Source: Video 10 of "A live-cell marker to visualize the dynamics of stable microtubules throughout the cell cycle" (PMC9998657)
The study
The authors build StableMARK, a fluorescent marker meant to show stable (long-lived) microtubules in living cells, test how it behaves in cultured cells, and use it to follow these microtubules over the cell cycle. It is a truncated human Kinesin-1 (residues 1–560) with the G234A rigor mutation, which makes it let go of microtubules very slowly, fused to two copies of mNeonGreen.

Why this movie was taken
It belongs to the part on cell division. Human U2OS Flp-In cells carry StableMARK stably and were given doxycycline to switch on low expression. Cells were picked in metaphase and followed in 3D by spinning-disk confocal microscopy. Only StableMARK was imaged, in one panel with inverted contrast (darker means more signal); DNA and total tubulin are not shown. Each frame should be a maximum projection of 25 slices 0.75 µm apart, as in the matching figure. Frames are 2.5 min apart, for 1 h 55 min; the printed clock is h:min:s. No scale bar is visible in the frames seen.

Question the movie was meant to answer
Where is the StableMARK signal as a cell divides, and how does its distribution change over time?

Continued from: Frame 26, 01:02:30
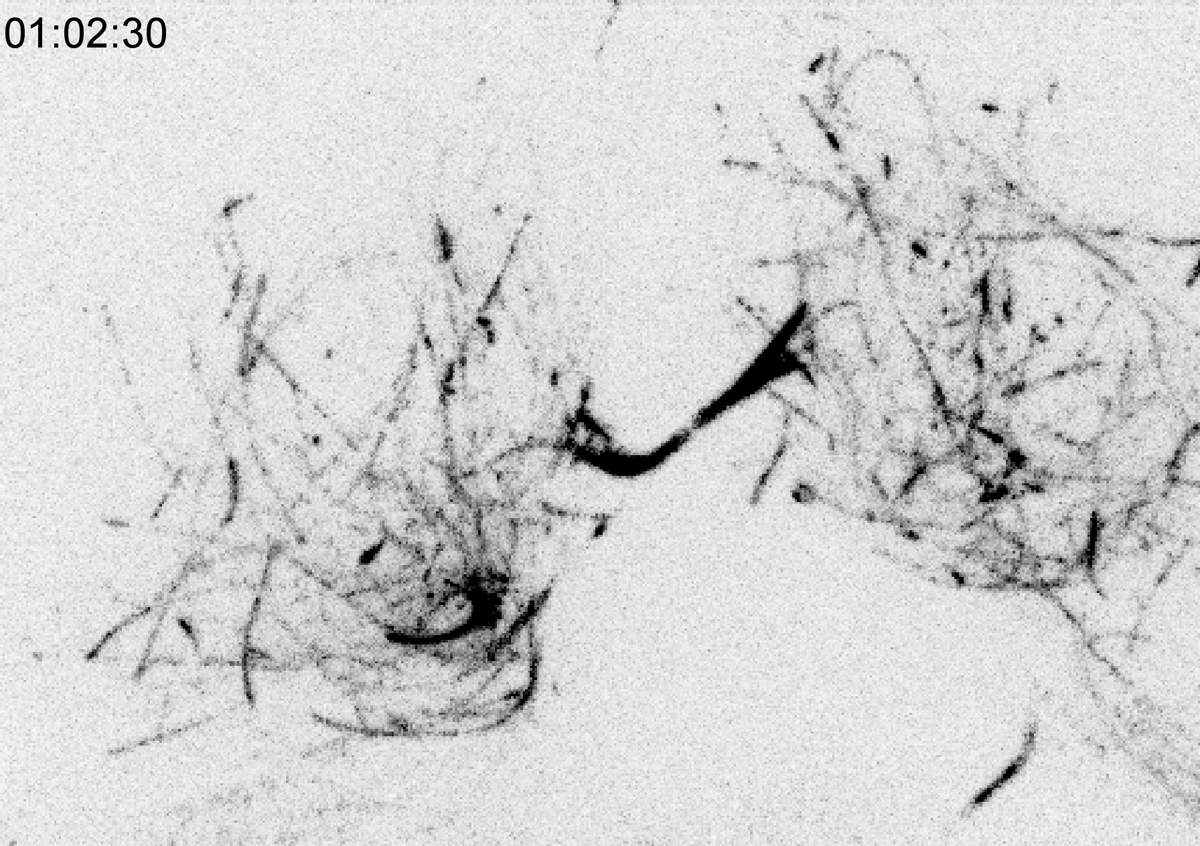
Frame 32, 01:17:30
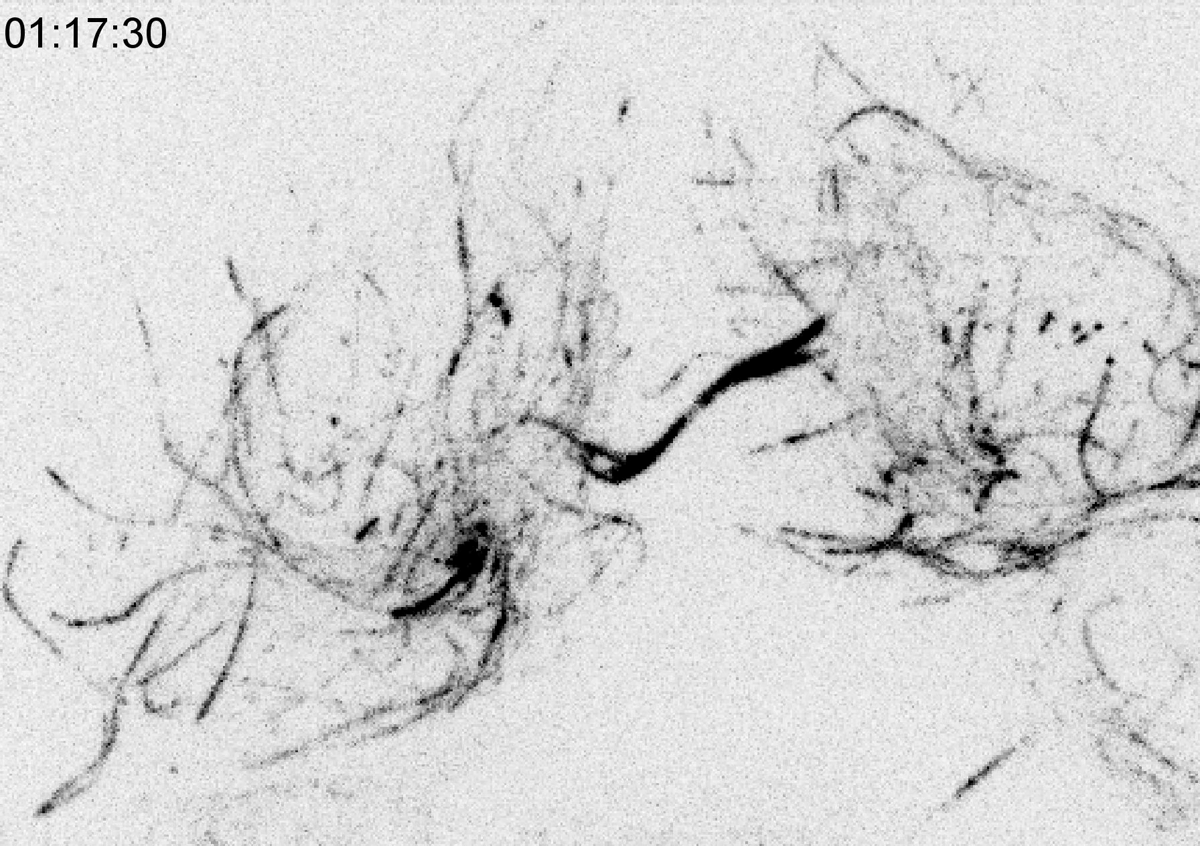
The daughters are now organising their interphase-like stable arrays into longer, bundled tracks, while the intercellular bridge keeps flexing without lengthening. In the compact-pole daughter, StableMARK-labelled filaments push farther outward away from the bridge, and by 01:17:30 several are long and wavy. Growth, sliding or continued respreading could carry them there, and buckling suggests compression. Its bridge-facing margin filaments crumple by about 01:07:30, then straighten into a curved bundle leaving the pole. In the other daughter, separate strands gather along the margins, thickening mostly after 01:12:30, probably through bundling or cortical retraction.

The bridge's compact-pole half straightens by 01:10:00, then bends again into an elbow, so the earlier hook was reversible flexing. Its end prongs draw into a tail toward that pole, while the opposite fork narrows but still shows two tips. The midbody break stays pale throughout, with dense arms on both sides and faint marker across it, so abscission is not evident.

The curved polar arm tilts and straightens yet persists, reinforcing its unusual longevity.

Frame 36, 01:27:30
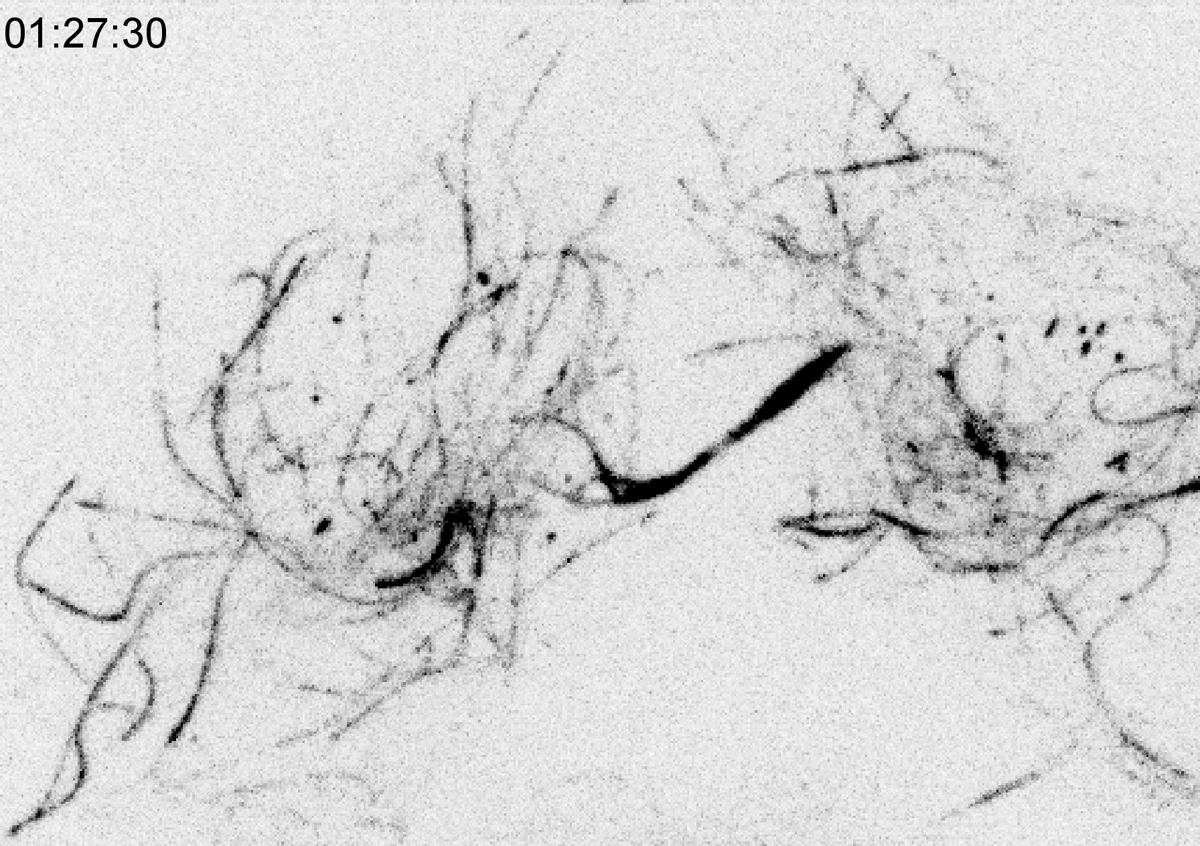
The intercellular bridge is being tidied into a compact, straighter bundle while the daughters reshape their stable arrays around it. Pole spacing and bridge length barely change. The fork on the looser-pole side closes: its two tips merge into a single taper by 01:22:30, probably through crosslinking or loss of less-bundled ends. The opposite end still trails fine strands, which spread apart by 01:27:30. The StableMARK break at the waist stays distinct with dense arms on both sides, so the midbody persists and abscission is not evident.

In the compact-pole daughter, strands beside the presumed nucleus condense into a thicker curved bundle by 01:22:30, probably by bundling. Meanwhile the thick bundle leaving the pole breaks up, leaving a short piece, so severing or depolymerisation continues even among stable microtubules. Outer filaments bend sharply, suggesting mechanical load. The polar arm still persists.

In the looser-pole daughter, scattered pieces give way to one short, dense bundle near the pole by 01:25:00, perhaps gathered by motors.

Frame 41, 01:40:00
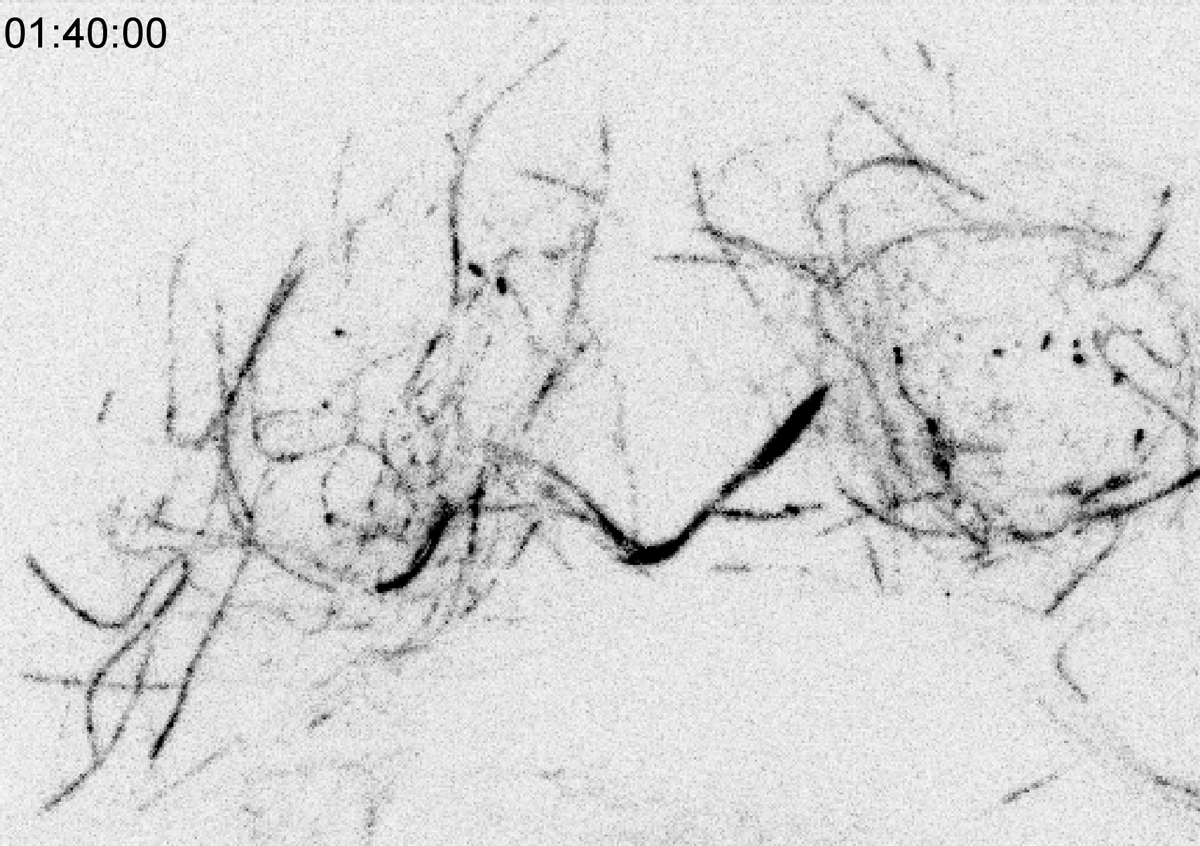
The daughters keep bending the intercellular bridge without severing it. The elbow in its compact-pole half moves sideways, mostly by 01:35:00, and deepens into a V. The looser-pole half steepens by roughly 10°, while the presumed pole regions end slightly closer, so mild compression could be buckling this stiff bundle. Fine strands at the compact-pole end gather into a longer tail by 01:37:30. The narrow waist stays continuously marked, so abscission is not evident.

In the looser-pole daughter, a thick margin bundle advances toward the bridge and separates from its neighbours by 01:37:30, perhaps moved by motors or cortical flow after severing. It meets the waist in projection only. A long filament also comes to arch over the presumed nucleus.

In the compact-pole daughter, an outer filament folds into a hairpin by 01:32:30. A nearby filament loses one leg of its sharp bend by 01:40:00, possibly by breakage there. The polar arm persists, so stability does not prevent movement or deformation.

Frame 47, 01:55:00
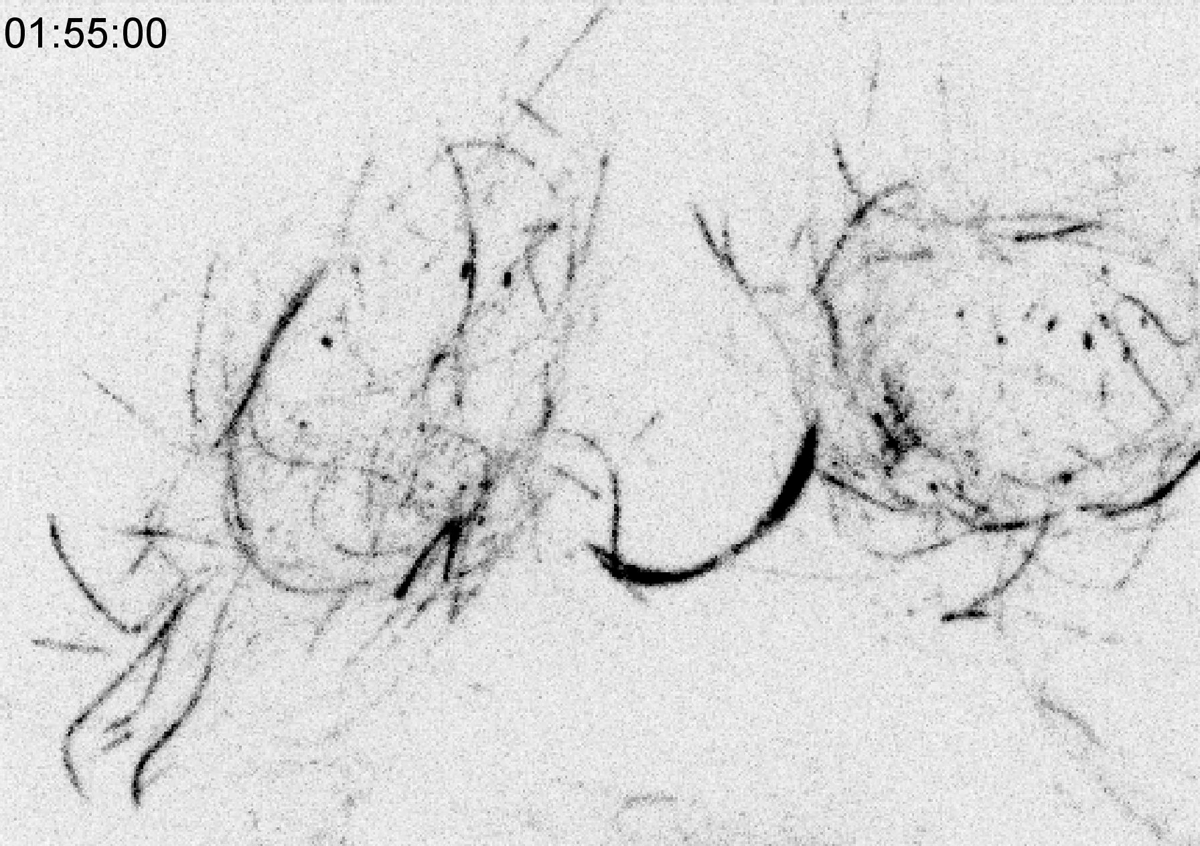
The daughters keep bending the intercellular bridge, which remains uncut when the movie ends. Its V opens into a smooth U, mostly by 01:47:30, as the looser-pole half swings almost upright against that daughter's margin. The bridge's ends draw slightly closer by 01:47:30, then part again, while its length along the curve changes little, consistent with fluctuating compression of a flexible, crosslinked bundle. The sharpest bend shifts to the compact-pole end, where the thin tail kinks upright by 01:55:00, as expected where fewer microtubules resist bending. The narrow waist stays faintly marked across its break.

In the looser-pole daughter, filaments projecting toward the gap swing upright and gather, probably with a remodelling margin. The bundle lying beside the waist fades or leaves, and the polar bundle becomes a spiky cluster by 01:52:30, perhaps splayed by motors.

The compact-pole arm appears as two joined strands from 01:50:00, suggesting it unbundled or folded. StableMARK has thus passed from spindle fibres to the midzone, then to a lasting bridge and interphase-like arrays, which still deform and turn over.

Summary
This dividing U2OS cell passes its StableMARK-labelled, probably long-lived microtubules through a series of structures. In metaphase (0 min) they form two half-spindles, probably mostly kinetochore fibres. Anaphase opens the spindle by 5 min, mainly as the poles separate, with some shortening of the half-spindles. Midzone strands gain marker by 10 min, and a furrow cuts in mainly from one side by 12.5 min, bundling them into an intercellular bridge by 15 min. From 12.5–15 min a filament array spreads from both poles, while spindle remnants shrink over 15–37 min. Released marker probably rebinds to newly stabilised microtubules there. The daughters move apart until about 37 min, probably as they respread; after about 22 min the bridge is drawn out with them, lengthening by about two-fifths while its waist thins by a similar share. A narrow break in the bridge's marker, clear by 30 min, suggests a midbody. Later the interphase-like arrays become sparser, longer and more bundled, curving around presumed nuclei. The bridge then keeps its length and bends repeatedly, but shows no cut by 01:55:00.

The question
The movie answers this clearly for marker location and partly for microtubule stability. StableMARK is densest on half-spindles in metaphase (00:00:00), remains on them in anaphase (00:05:00), builds up on the midzone (00:10:00–00:12:30), then marks the bridge and two new arrays (00:15:00–00:30:00). Spindle remnants fade, whereas the bridge stays marked to 01:55:00 and the arrays resolve into long, curved filaments (01:02:30 onward). Without total tubulin or turnover measurements, marker binding, crowding and true stabilisation cannot be separated, and rigor kinesin might add stability itself. The densest structures saturate the display, and late fading may include bleaching, since a marked bundle outside the two daughters fades too. Chromosome positions are inferred, and this is one cell.

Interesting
1. A thick curved bundle lies beside one pole at 00:00:00, and a hook or arm persists there until 01:55:00. One daughter may inherit an interphase microtubule bundle. I am confident that something long-lived persists, less that it is one bundle, because crowding between about 12 and 25 min interrupts tracking. Photoconvertible tubulin and a centriole marker, filmed from before mitosis, would test it.

2. The bridge has a narrow StableMARK break, clear from 00:30:00 to the end except for partial filling at 00:40:00–00:42:30. Because the marker is expressed in the cell, antibody access cannot explain it; crosslinkers may block kinesin binding. Moderately sure, since bridge tilt could have caused the brief filling. Co-imaging tubulin and PRC1, and partial PRC1 depletion, would test it.

3. The bridge is bent from about 00:47:30 and becomes a V, then a U, at nearly constant length (01:27:30–01:55:00), suggesting low tension or compression. In HeLa cells, tension release bends the bridge and is followed within 10–15 min by the microtubule cut (PMC9730121), yet none is visible here after more than an hour. The bending is certain, the load uncertain; stabilisation by the marker is one possible cause of delay. Traction-force imaging, laser cutting, an ESCRT-III marker and unmarked control cells would test it.

